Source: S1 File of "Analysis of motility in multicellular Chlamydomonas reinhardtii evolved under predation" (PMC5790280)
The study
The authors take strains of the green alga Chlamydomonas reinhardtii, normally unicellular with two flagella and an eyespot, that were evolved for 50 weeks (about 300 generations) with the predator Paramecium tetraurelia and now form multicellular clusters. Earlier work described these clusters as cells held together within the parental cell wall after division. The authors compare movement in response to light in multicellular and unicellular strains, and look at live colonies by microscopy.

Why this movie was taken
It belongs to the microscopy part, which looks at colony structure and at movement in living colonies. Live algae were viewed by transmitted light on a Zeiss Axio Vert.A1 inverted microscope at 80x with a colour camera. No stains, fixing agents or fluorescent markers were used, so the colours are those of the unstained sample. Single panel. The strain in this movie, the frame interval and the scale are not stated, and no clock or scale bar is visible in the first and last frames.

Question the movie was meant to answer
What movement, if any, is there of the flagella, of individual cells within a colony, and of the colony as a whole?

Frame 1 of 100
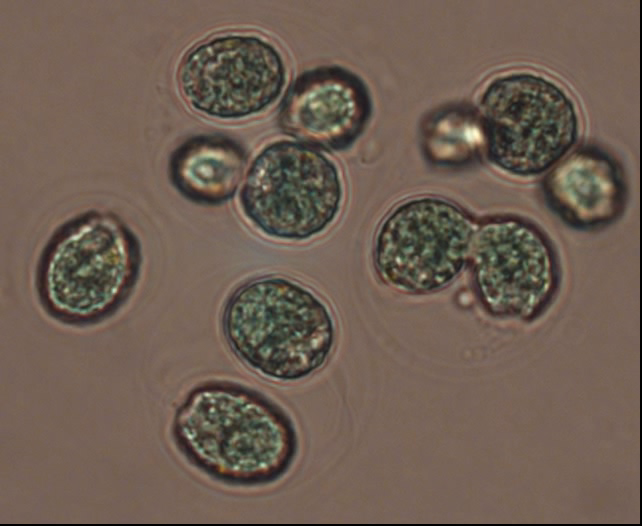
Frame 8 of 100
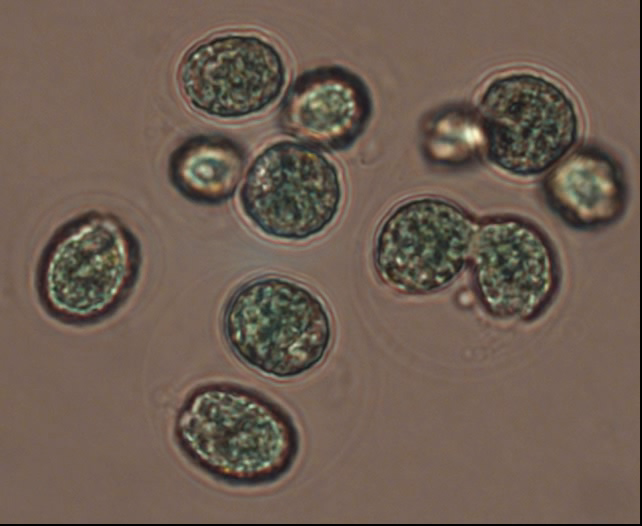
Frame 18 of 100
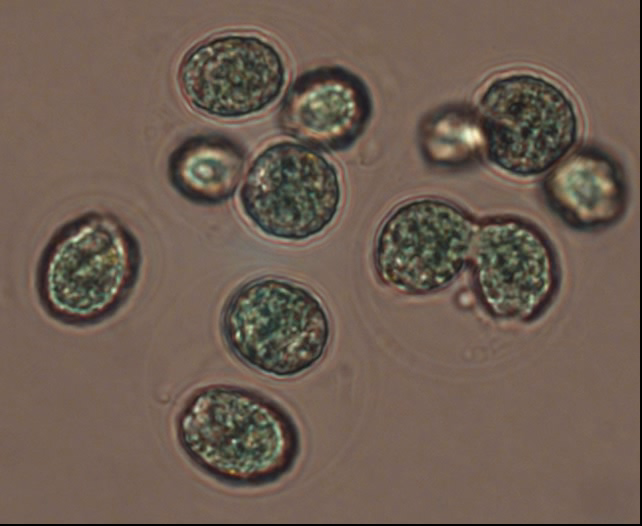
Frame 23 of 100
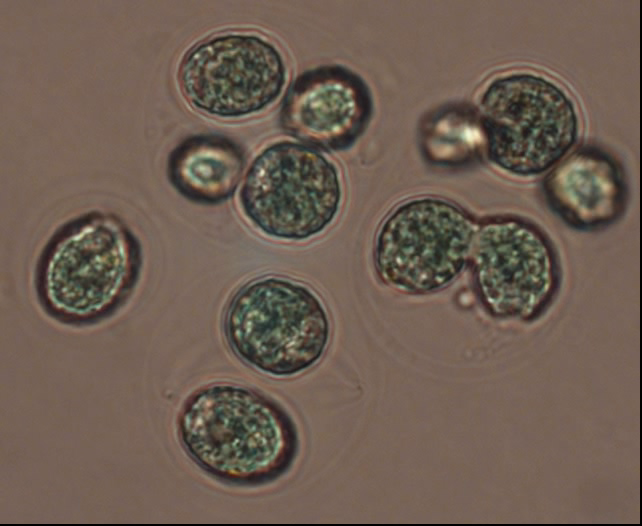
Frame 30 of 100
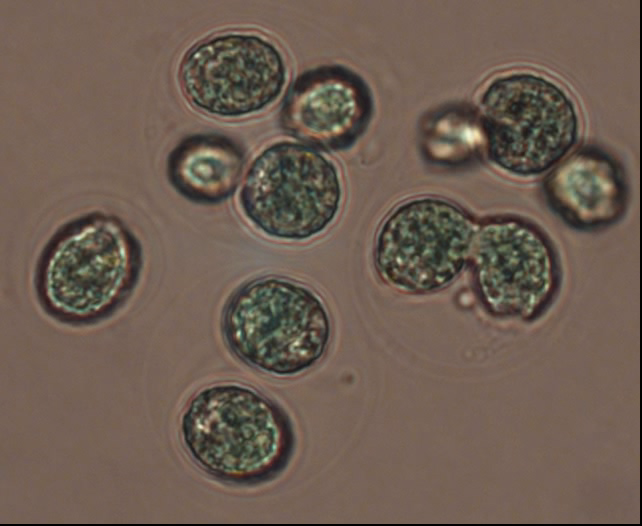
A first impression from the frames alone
Cells with probably active flagella stay inside an intact-looking envelope. Seen: both lower cells reorient, fine lines bend beside each of them, and neither cell leaves the faint outline. Established: Chlamydomonas daughters normally hatch once an enzyme, delivered by their own flagella, digests the mother wall. Inference: if the daughters already have working flagella, growing flagella is not the step that failed. The likelier block is too little enzyme, poor secretion, or an envelope that resists digestion. This would place the evolved change late in the hatching programme. The background describes retention within the parental wall but not whether the retained cells are mechanically active.

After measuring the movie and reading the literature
Trapped algal cells still move their flagella
In one film, two of two sister algal cells move their flagella and turn inside a thin shared envelope without leaving it, which the source paper already reports; whether a weak hatching enzyme or a tough wall keeps them in is untested.

What cannot be tested comes first. This film has no time base, no ancestor control and no measure of enzyme or wall, so it cannot say why the cells stay in.

What is seen is solid but is one group. In 2 of 2 lower cells, paired fine lines from the front end bend, straighten and coil between frames. Motion exceeds background in 99 of 99 steps beside the lower cell and 94 of 99 beside the upper, against 2 of 99 below the neighbouring right pair. Both cells turn. The upper cell's texture no longer matches its start by frame 9; the lower tilts away, returns to 0.92 similarity at frame 61 and tilts again. The still neighbours exclude drift.

A faint ring surrounds the pair. It fits an ellipse within about 1 pixel, is concentric with neither cell and persists through the film, though three weak sector readings overlap background and sectors behind cells are unseen. Neither cell leaves. Flagella reach the ring and curl back along it; in 5 of 100 frames their signal lies slightly beyond the fitted line, up to 1.11 of its radius, where blur, a double ring or brief protrusion are all possible.

The behaviour is not general even here. The left side of the four-cell group moves in 61 of 99 steps, its right side in 6, and the right pair hardly moves, although the authors draw flagella there.

All this is already in the source paper: the text says cells move flagella inside the colony and cannot escape, citing this file, and Fig 5 traces this field. Trapping in the maternal wall is its hypothesis.

What remains is the inference that evolution blocked a late hatching step. These cells clearly are not held for want of flagella, unlike fap265 mutants, and reduced wall-digesting metalloproteinases are known to delay hatching. But normal daughters also grow cilia before release, and these colonies release motile cells at about 16 cells, so a snapshot of an ordinary or merely slow stage is possible.

The nature of the envelope is open too. It is faint and about 1.8 times wider than both cells' volume would need, which suggests expanded matrix. Against that, the matrix-held B2-01 is scored unicellular here, while the wall-enclosed B2 strains are the multicellular ones, and the cells turn freely.

Verdict: observation confirmed for one pair and already published; mechanism untested. Adding hatching enzyme and timing release against the ancestor would decide it.

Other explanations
1. Ordinary stage before hatching: normal daughters stay in the parental wall until they grow cilia and are released. Needs a release time course beside the ancestor; cannot be run. About 30% for this pair. Against it as the whole story: the authors report over 99% of flagella internal, about 1000 colonies seen.

2. Envelope is expanded matrix and not an undigested mother wall. For: the ring is faint, whereas the sister paper says walls look much darker than matrix, and it is about 1.8 times wider than a sphere of both cells' volume (my arithmetic). Against: the one B2 strain described as matrix-held, B2-01, is scored unicellular in this paper (S1 Table), while B2-03, B2-04 and B2-11, described as wall-enclosed, are scored multicellular; also cells turn freely, unlike in a gel. Strain in the movie is unstated. Needs wall labelling; cannot be run. About 20%.

3. Diffraction halo only: about 3%. The ring is concentric with neither cell and lines bend back at it.

4. Drift, flicker or passive motion: about 3%. Background and neighbours stay still.

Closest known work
Nearest: PMC5790280 (opened): same movie, observation and trapped-daughter hypothesis. Left as new: only the untested enzyme or late-block inference.

PMC11638089 (opened; commentary on Kim et al. 2024, whose full text PMC11852343 was not available): reduced metalloproteinase expression delays hatching and gives palmelloids. Same proposed mechanism; a lab mutant, not an evolved line, and it does not describe flagella moving inside.

PMC5607191 (opened by passage): fap265 daughters lack flagella in the sporangium and hatch poorly. Same retention, opposite flagellar state.

PMC6382799 (opened by passage): same evolution experiment; wall-enclosed and matrix-held strains; passages do not treat flagellar activity or enzymes.

PMC6124120 (opened by passage): settling-selected line transcriptome; no passage on hatching or sporangin.

PMC8270964 (opened by passage): rotifer-selected, matrix-held groups, fewer swimming cells.

PMC10113551 (opened by passage): salt palmelloids, curtailed flagella inside mother walls.

PMC13525550 (opened by passage): field strains; no hatching passage found.

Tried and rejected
Rejected as causes of the motion: drift (at most about 1.6 px), flicker or compression (background 0.0001), halo. My first reading that all motion stops at the ring was narrowed: 5 of 100 frames have flagellar signal at 1.05-1.11 of its radius. Extension to the whole field was dropped: the right pair is nearly still (2 of 99 steps). The four-cell group's upper and middle cells change texture to 0.50 and 0.53 by frame 100 and the single left cell ranges 0.76-0.88, so some turning occurs where little line motion is seen. Top-cell segmentation jumped (3361-6644 px) and was not used. Beat frequency was not attempted (unknown frame interval). Absolute size was not relied on: the Fig 5 bar would make these cells about 20-25 micrometres, much larger than in Fig 1.

